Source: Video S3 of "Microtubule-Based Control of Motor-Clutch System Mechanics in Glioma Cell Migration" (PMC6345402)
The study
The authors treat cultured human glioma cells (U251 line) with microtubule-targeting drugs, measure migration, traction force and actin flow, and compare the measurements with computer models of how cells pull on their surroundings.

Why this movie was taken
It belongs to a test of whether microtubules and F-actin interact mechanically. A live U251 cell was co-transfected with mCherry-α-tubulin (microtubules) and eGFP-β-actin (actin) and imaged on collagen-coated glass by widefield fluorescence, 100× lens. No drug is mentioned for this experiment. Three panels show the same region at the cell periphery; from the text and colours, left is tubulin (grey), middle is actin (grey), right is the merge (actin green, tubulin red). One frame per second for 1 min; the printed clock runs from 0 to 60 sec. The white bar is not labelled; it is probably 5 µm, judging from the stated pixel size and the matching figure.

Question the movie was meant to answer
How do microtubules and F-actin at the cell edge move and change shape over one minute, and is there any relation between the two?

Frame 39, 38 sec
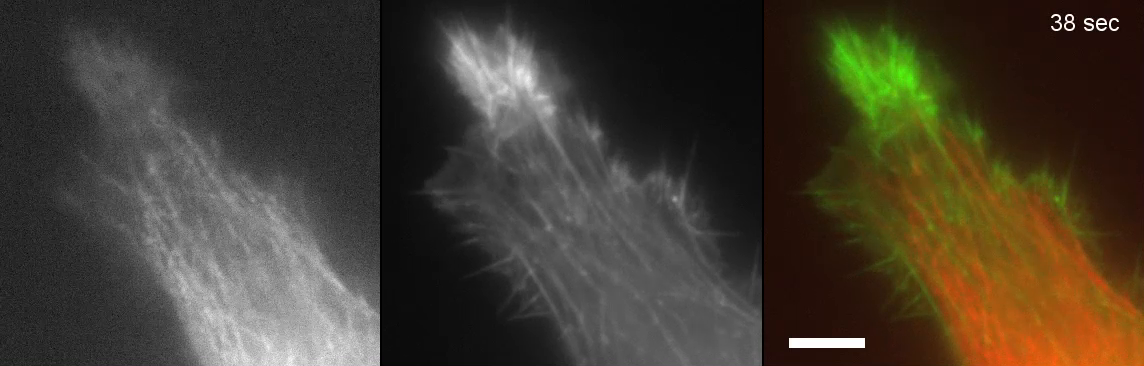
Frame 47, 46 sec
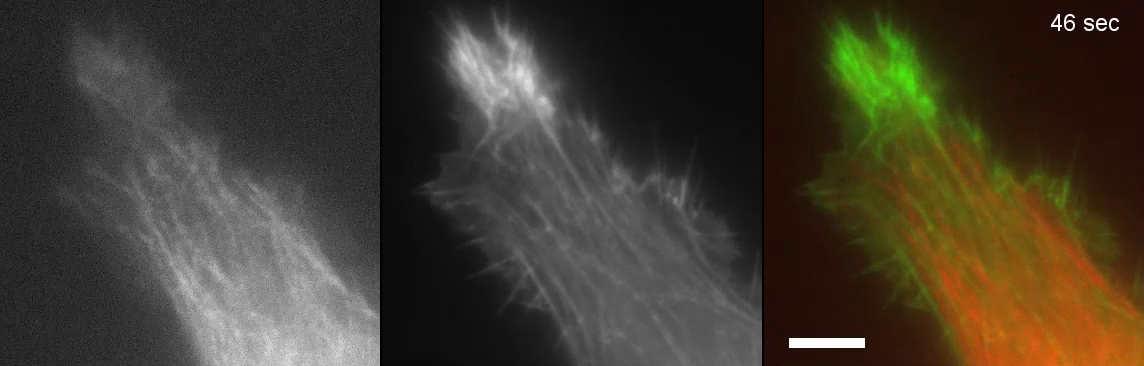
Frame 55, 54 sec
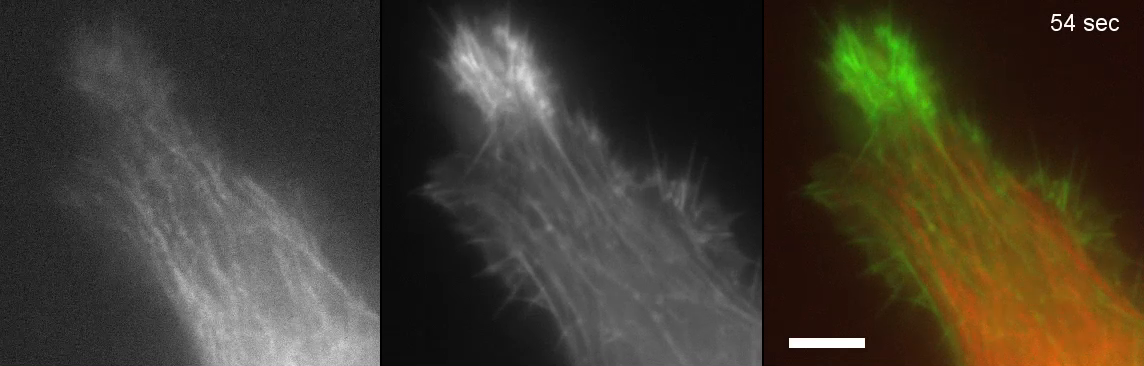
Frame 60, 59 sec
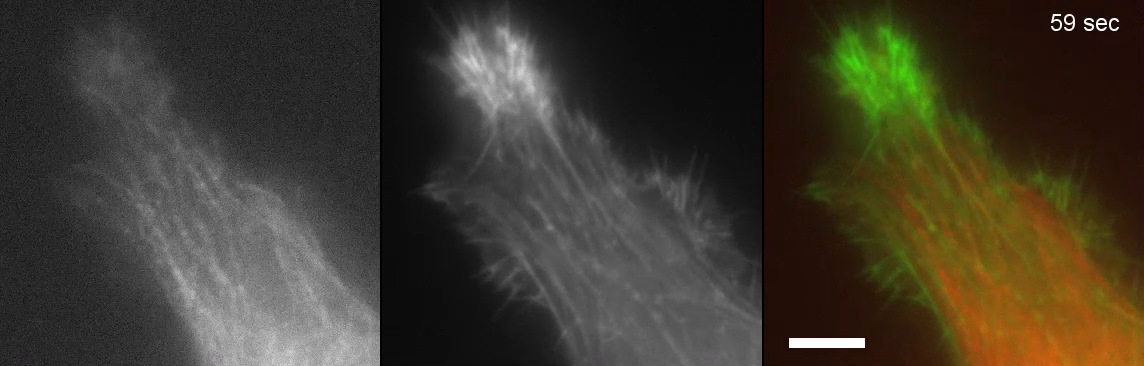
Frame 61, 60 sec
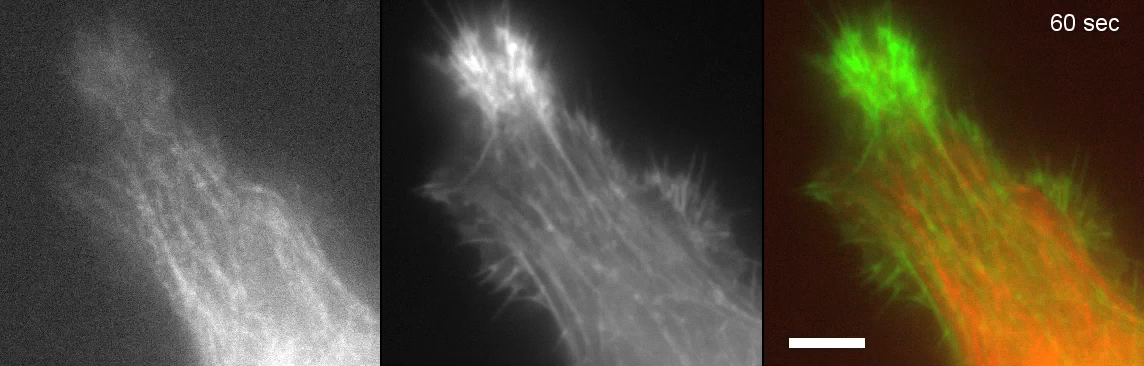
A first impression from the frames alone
A smooth, actin-poor flank lobe becomes ribbed and scalloped within about 15 s, with no visible microtubule inside. Seen: a narrow rim spreads into a broad rounded lobe with weak, even β-actin signal (about 38-46 sec). It then stops, sharpens internal ribs and draws its rim into points (48-54 sec), while tubulin stays in a band along its base. Known: branched lamellipodial actin can reorganize into fascin-bundled microspikes, and blebs can start actin-poor and recruit actin later. Inference: this is either a sheet-to-microspike conversion or a bleb-like start that gains actin. The intermediate is unusual because the rim has no bright actin band at its fastest advance.

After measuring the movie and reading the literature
Thin actin sheet spreads, stalls, then spikes
On the side of one glioma cell a thin actin-containing sheet spreads out by a little over one micrometre in some ten seconds, stops and then shows a few spikes, which is ordinary cell-edge behaviour; part of the apparent sudden 'smooth to ribbed' switch comes from the video compression refreshing the picture.

What could not be tested comes first: there is no membrane marker, no Arp2/3, fascin or myosin perturbation, and no second movie able to show the event. What follows rests on one measured lobe in one cell.

The flank event is real. A narrow actin rim widens from about frame 39 and stops near frame 50. The actin-positive area in the flank window grows from about 5.3 to 9.7 µm², the front moves a little over 1 µm, and top speed is about 0.21 µm/s. There is no drift, and the grey and merge panels agree. After the stop, a point rises on the upper rim, a bundle grows at the base and a second point appears lower down, until about frame 55.

The first description needs correcting. The strongest rib is a filopodium present from frame 1, along which the sheet spreads. Ribbing is local: lower-half rib contrast and front roughness do not rise after the stop. The lobe is not actin-poor, reaching 0.63 of the much thicker body's signal. The abruptness is partly compression: the file refreshes every ten frames, the smooth interval falls inside one block, and the upper point doubles in contrast exactly at the frame-51 refresh. Onset can be placed only between frames 48 and 51; growth after 51 is not explained by the refresh.

Actin gain is about five times tubulin gain relative to the body, favouring a thin actin sheet over a cytoplasm-filled bleb. Yet the lobe's tubulin gain is the largest of four regions compared, bleaching is uneven, and no bleb with tubulin was available as a control. Blebs in one cell of Video S2 look different, round with a bright cortex. Focus was steady to frame 47 but was not read later.

Of three rounded thin protrusions viewed in this movie, two ended with points and one, at the tip, faded without them.

The best account, about 75% likely, is a transient lamellipodium-like sheet that runs along an existing filopodium, stalls and carries spikes. Whether the spikes reuse its filaments is untested. The source paper uses the movie for microtubule buckling and actin flow; Figure 5F marks the tip, not the flank. The sequence is known: lamellipodial filaments converge into bundles, bundling follows branched growth in vitro, lamellipodia overrun filopodia adhesions and pause, and modelled transient lamellipodia end partly by bundling. What remains new is only a single sighting in a glioma cell.

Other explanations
1. Bleb that later gains actin (about 8%). For: rounded outline, no clear bright rim, the largest tubulin gain of the regions compared. Against: ragged edge crossed by a filopodium, no rounding up or retraction by f60, and unlike the blebs in one cell of Video S2, which are spherical with a thin bright cortex.

2. A ruffle or out-of-plane sheet settling into focus (about 12%). For: widefield, no membrane marker. Against: continuous lateral advance in kymographs; interior high-pass sharpness steady at 2.1-2.2 over f24-47. That readout was cut off after f48, so focus during rib appearance (f49-60) was not checked by this measure.

3. Compression artefact for the whole event (about 3%). It explains part of the sudden rib onset at f51, but not the advance nor bundle growth at f51-55 inside one block.

4. Ribs already present but hidden. True for one rib, the old filopodium. Fine ribs during f42-50 cannot be excluded because the codec smooths that interval; this is compatible with the best explanation.

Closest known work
Nearest, opened: PMC2229861 (B16F1 cells): filopodia and microspikes form by gradual convergence of lamellipodial filaments into bundles; one example began about 30 s before fixation. Same: sheet first, bundles later. Differs: active mDia2 expressed, other cell type, EM evidence.

Opened: PMC4167701 (rat and human fibroblasts): lamellipodium advances over filopodia shaft adhesions, then pauses. Same: sheet running along an existing filopodium and stopping. Differs: integrin label, longer times.

Opened: PMC2538570: in vitro, Arp2/3 network first, fascin bundles later. Same order, no cells.

Opened: PMC3914813 (model): transient lamellipodia last about 30 s to minutes, ended by bundling, severing and capping. Same life cycle, theory.

Opened: PMC13015326 (preprint): branched actin denser under higher membrane-actin stress and at maximum spread area, so a dim edge while spreading is not exceptional. Differs: Arp2/3 knock-in mouse fibroblasts.

Not opened: PMC7296148 (abstract only).

Left as new: only that it is seen once in a U251 cell.

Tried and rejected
Drift (≤0.2 px) and duplicate frames (none by mean difference). Front roughness did not rise after the stop and lower-half rib contrast stayed flat: these go against lobe-wide ribbing and scalloping. Rib contrast before f47 is contaminated by the moving edge. Edge-aligned profiles for the upper lobe latched on to the basal bundle in several frames and were dropped. Actin/tubulin gains in other regions: tip 0.25/0.022, left veil 0.204/0.005, null patch 0.073/0.009; the tip mask includes the bright tip and is a weak control. Sharpness after f48 was not read.

